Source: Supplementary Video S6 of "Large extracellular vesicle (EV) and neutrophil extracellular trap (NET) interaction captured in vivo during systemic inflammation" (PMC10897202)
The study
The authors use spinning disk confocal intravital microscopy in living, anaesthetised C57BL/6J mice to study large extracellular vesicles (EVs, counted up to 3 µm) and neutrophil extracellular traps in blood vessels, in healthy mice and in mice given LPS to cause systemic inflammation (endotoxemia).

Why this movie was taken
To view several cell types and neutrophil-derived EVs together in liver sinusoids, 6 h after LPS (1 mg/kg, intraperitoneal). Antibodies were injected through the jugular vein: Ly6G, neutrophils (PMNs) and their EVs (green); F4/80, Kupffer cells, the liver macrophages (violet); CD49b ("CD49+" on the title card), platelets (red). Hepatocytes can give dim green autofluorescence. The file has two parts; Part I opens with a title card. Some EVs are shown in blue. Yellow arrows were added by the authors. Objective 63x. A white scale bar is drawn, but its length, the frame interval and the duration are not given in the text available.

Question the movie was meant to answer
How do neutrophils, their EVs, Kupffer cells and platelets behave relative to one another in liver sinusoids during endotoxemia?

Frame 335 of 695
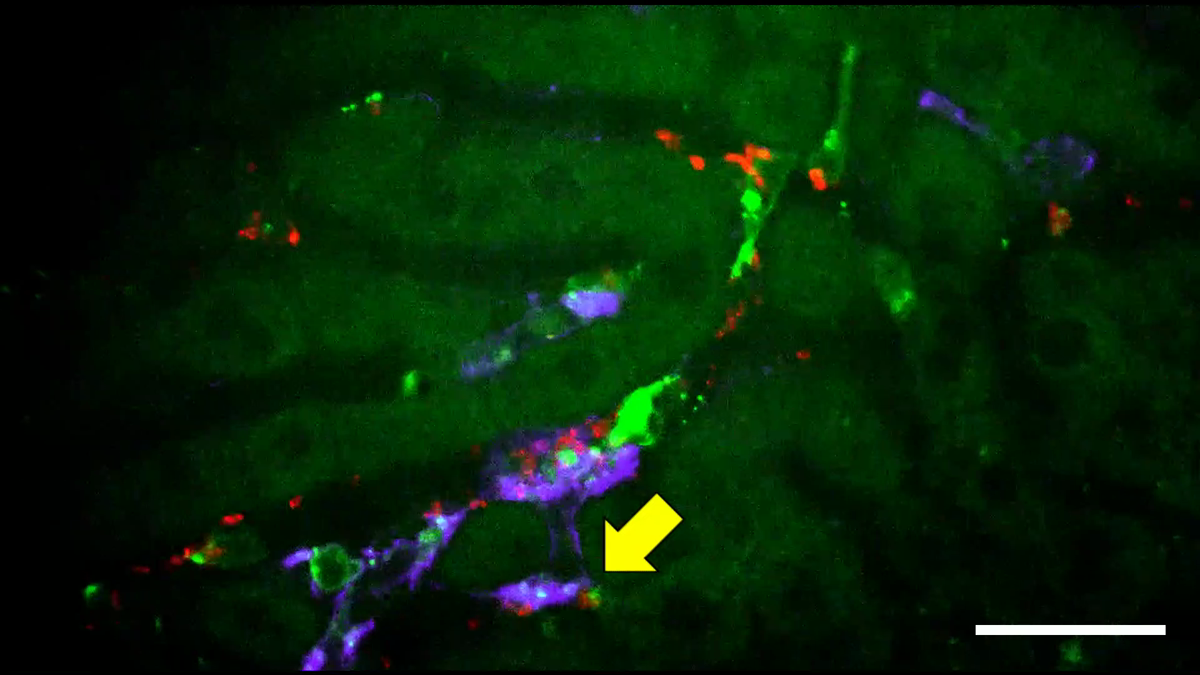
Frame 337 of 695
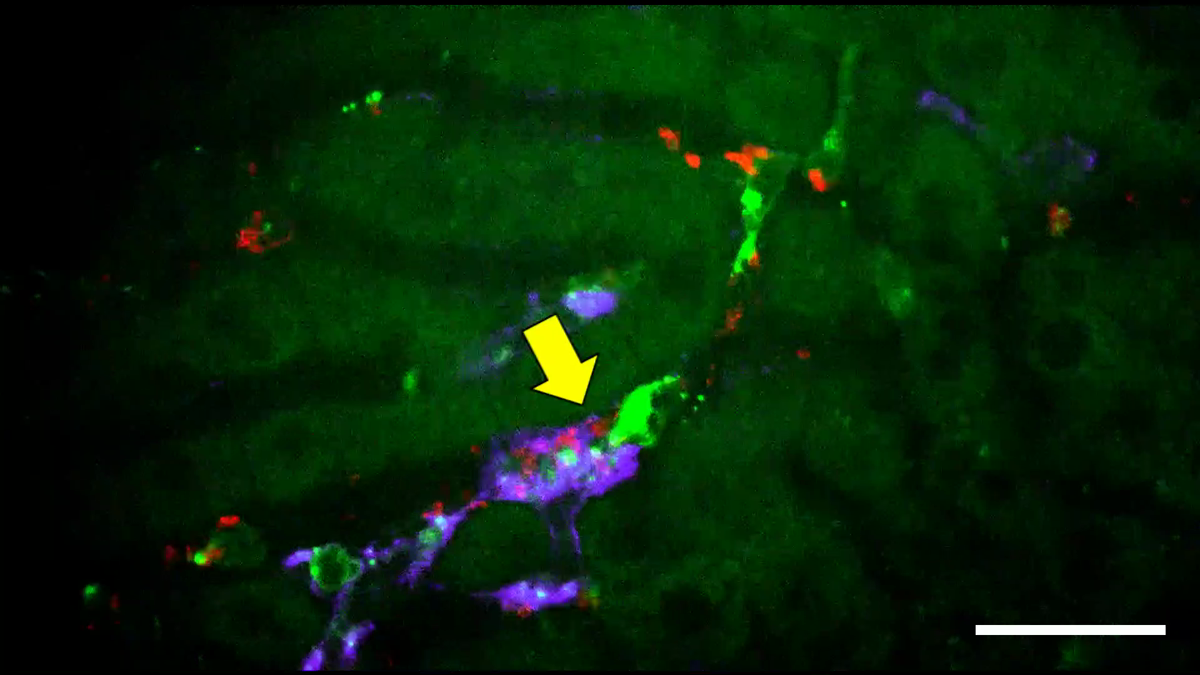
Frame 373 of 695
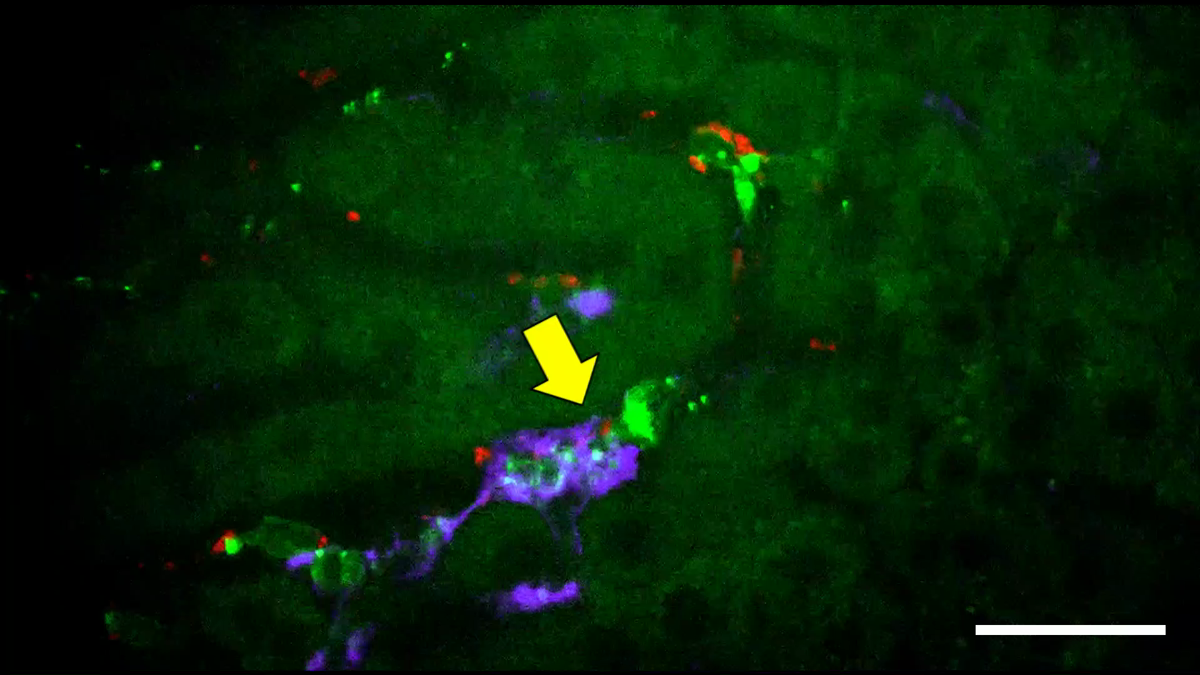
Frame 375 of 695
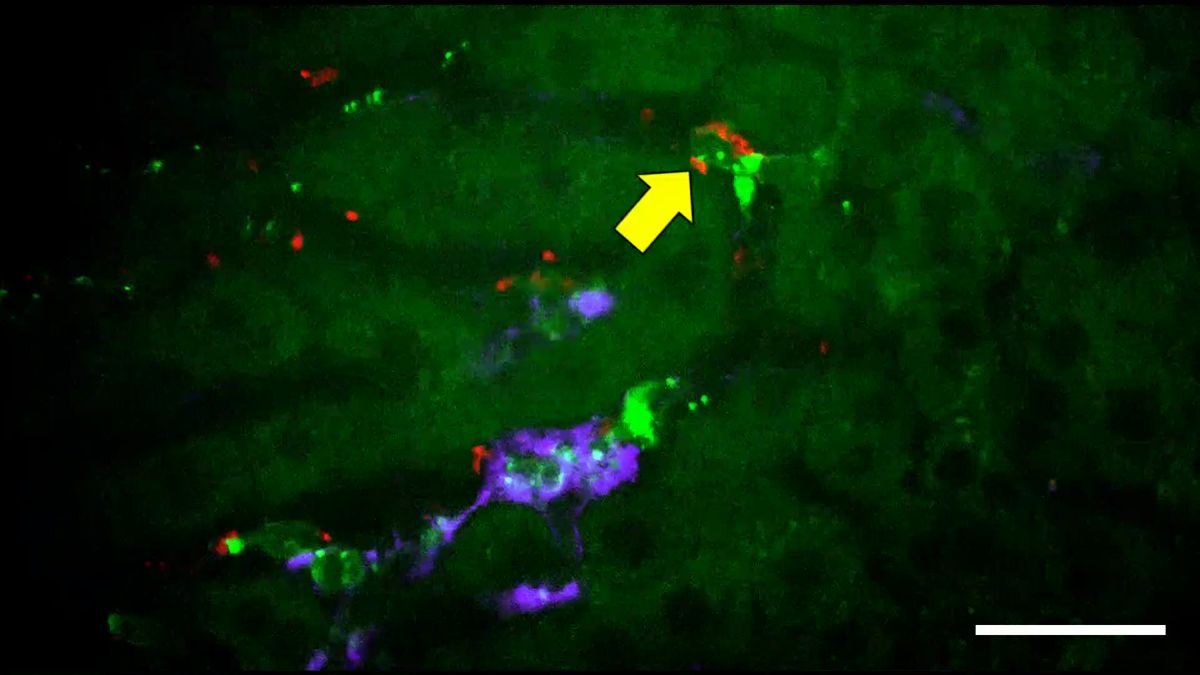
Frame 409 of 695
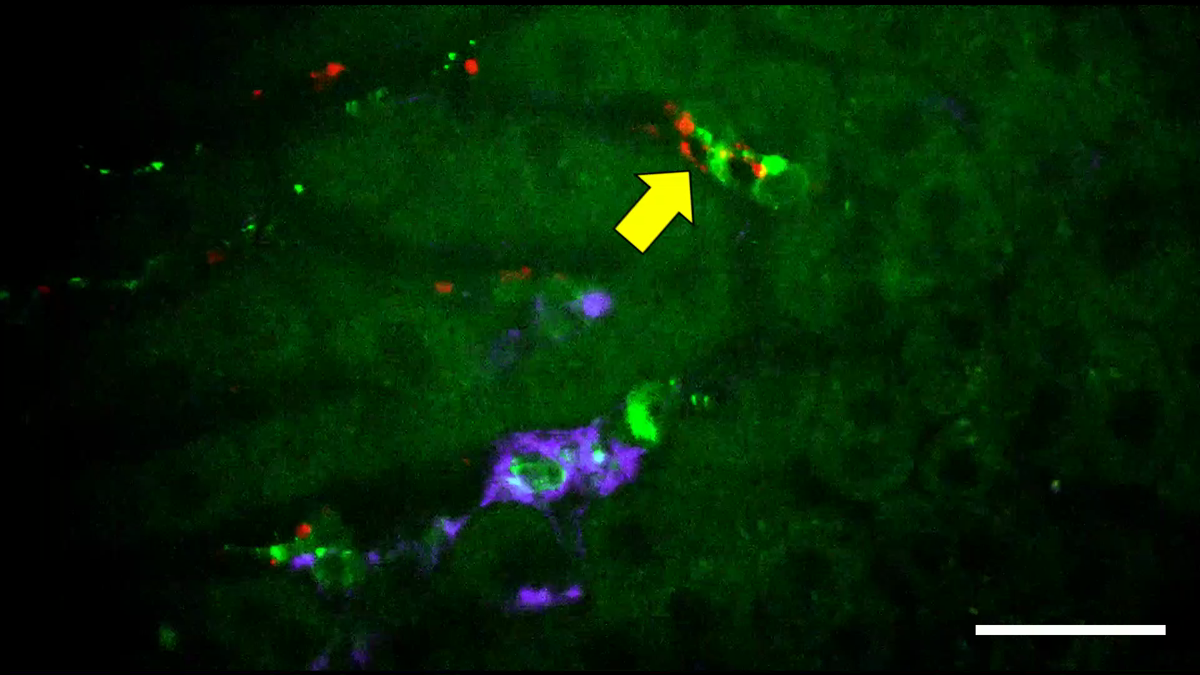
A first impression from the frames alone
A closed Ly6G ring emerges within a Kupffer cell beside persistent bright bodies. Seen: partial Ly6G outlines resolve into a ring enclosed by F4/80, while one or more small bright bodies keep their places. The ring is several platelets wide. Established: Kupffer cells remove aged or dying neutrophils. Inference: the cell may hold a whole neutrophil or large fragment as well as vesicle-sized cargo, so some Ly6G puncta in Kupffer cells could be breakdown products of engulfed neutrophils, not EVs taken up as EVs. A wrapped surface cell brought into focus would look similar.

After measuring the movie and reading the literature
Neutrophil-like outline surrounded by a liver macrophage
In one macrophage of an inflamed mouse liver, a neutrophil-like outline comes into view beside smaller bright bodies, but the focus drifts and no test separates inside from outside, so the neutrophil may be hugged rather than swallowed.

What is missing comes first: there is no z-stack, outside-only label, DNA dye or acid reporter for this cell, and no other movie stains F4/80. Whether the outlined body lies inside the Kupffer cell is untested.

Kupffer cells sit in the sinusoid lumen and remove spent cells, so a neutrophil inside one would be ordinary. It would matter here because Part II reads Ly6G spots in Kupffer cells as engulfed vesicles.

The observation holds in one cell. From frame 337 partial Ly6G edges appear, and by 371 a closed outline is surrounded in-plane by F4/80. Rim signal rises from 53 (341) to 117 (407), outline coverage from 0.29 to 0.99, and F4/80 closure from 0.76 to 1.00. A septum often divides it. It looks neutrophil-sized, but my radial sizing failed and the scale is uncertain. Two bright bodies beside it roughly keep their places.

The meaning is less secure. The plane moves: hepatocyte texture changes, another Kupffer cell vanishes, and the target's F4/80 area triples. Early on, the upper left of the site has almost no F4/80 and looks like open lumen with platelets. Time and depth change together, so that is suggestive only. A second Ly6G ring, partly wrapped by F4/80 at mid-left, fades as its F4/80 fades while its bright body remains. Thus wrapped rings recur (target closed, mid-left partial, 5 others open or unclear, of 7 contacts chosen by eye), and rings can come and go with drift. The lower-left ring is unenclosed (closure 0.28-0.35) and two-chambered, but a small ring adjoins it from the start, so it is weak evidence.

Against my reading, drift slows after about 360 while the ring keeps sharpening, closure stays at 0.96 or more, and the F4/80 hole precedes the visible ring. Active wrapping or engulfment already complete therefore remains possible. I put embrace partly revealed by drift at 55%, whole-cell engulfment at 28%, fragments at 12%.

The step from ring to puncta is not supported: both tracked bodies are present from frame 291 and none was seen to leave the ring. Bites are another source, since Kupffer cells tear fragments from antibody-coated iNKT cells.

The paper cites Part I only for cell interactions; the figures opened show exogenous vesicles in Kupffer cells, NETs or platelets, not this state. Neutrophil removal by Kupffer cells is established. What is left is one ambiguous live example and a fair caution about reading every Ly6G spot as a vesicle.

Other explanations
1. Whole neutrophil engulfed: about 28%. For: lasting in-plane closure, fixed position, nearby cargo bodies, dimmer Ly6G than the adjacent saturated neutrophil. Against: no cup closure resolved apart from focus change; no inside/outside test; 1 of 7 contacts closed.
2. Large fragment or several phagosomes: about 12%. For: septum; the size is uncertain. Against: a two-chambered outline also occurs unenclosed.
3. Antibody-laden endosomes around the Kupffer nucleus: about 4%. For: injected antibody can enter Fc-receptor-bearing cells (established); hole seen before the ring. Against: thin continuous outline.
4. Bleed-through, display or splice: under 1%; green rises as blue falls inside the ring.
Origin of the bright bodies: not linked to the ring. P1 and P2 are present from frame 291 and nothing is seen leaving the ring (0 events). Vesicle uptake, bites and earlier neutrophil breakdown all remain open.

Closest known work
Nearest opened: PMC6868070 (passages), review stating that ageing neutrophils are eliminated in the liver, mostly by Kupffer cells. Same: the proposed biology. Left as new: only a single live, ambiguous image in endotoxemia.
PMC5585239 (opened, passages): Kupffer cells ripping fragments from crawling antibody-coated iNKT cells, intravital. Same: Kupffer cell, sinusoid, injected antibody. Differs: iNKT cells, anti-CXCR3 antibody, fragments. Offers another non-vesicle source of bodies.
PMC10897202 (source, opened): EV uptake by Kupffer cells.
PMC12716991 and PMC5504293 (abstract only): macrophage trogocytosis versus phagocytosis; damaged hepatocytes engulfed by Kupffer cells.
Ten searches, limited to open titles and abstracts, found no live image of a Ly6G ring in a Kupffer cell in endotoxemia.

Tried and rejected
Splice, arrow and bleed-through artefacts rejected. First P1 track jumped to the ring edge; redone. Automatic Ly6G object sizes merged neighbours and overlays, lower-left sizes merged or split, and radial sizing of the target failed; none used for size. First crop of the view 1 contact missed the cell, redone. S3 and S4 lack F4/80. My first report called the lower-left ring single, then septate; a check shows a small adjoining ring from 321, so that argument is weakened. It also missed the mid-left ring. Bleaching cannot explain the target's rise.

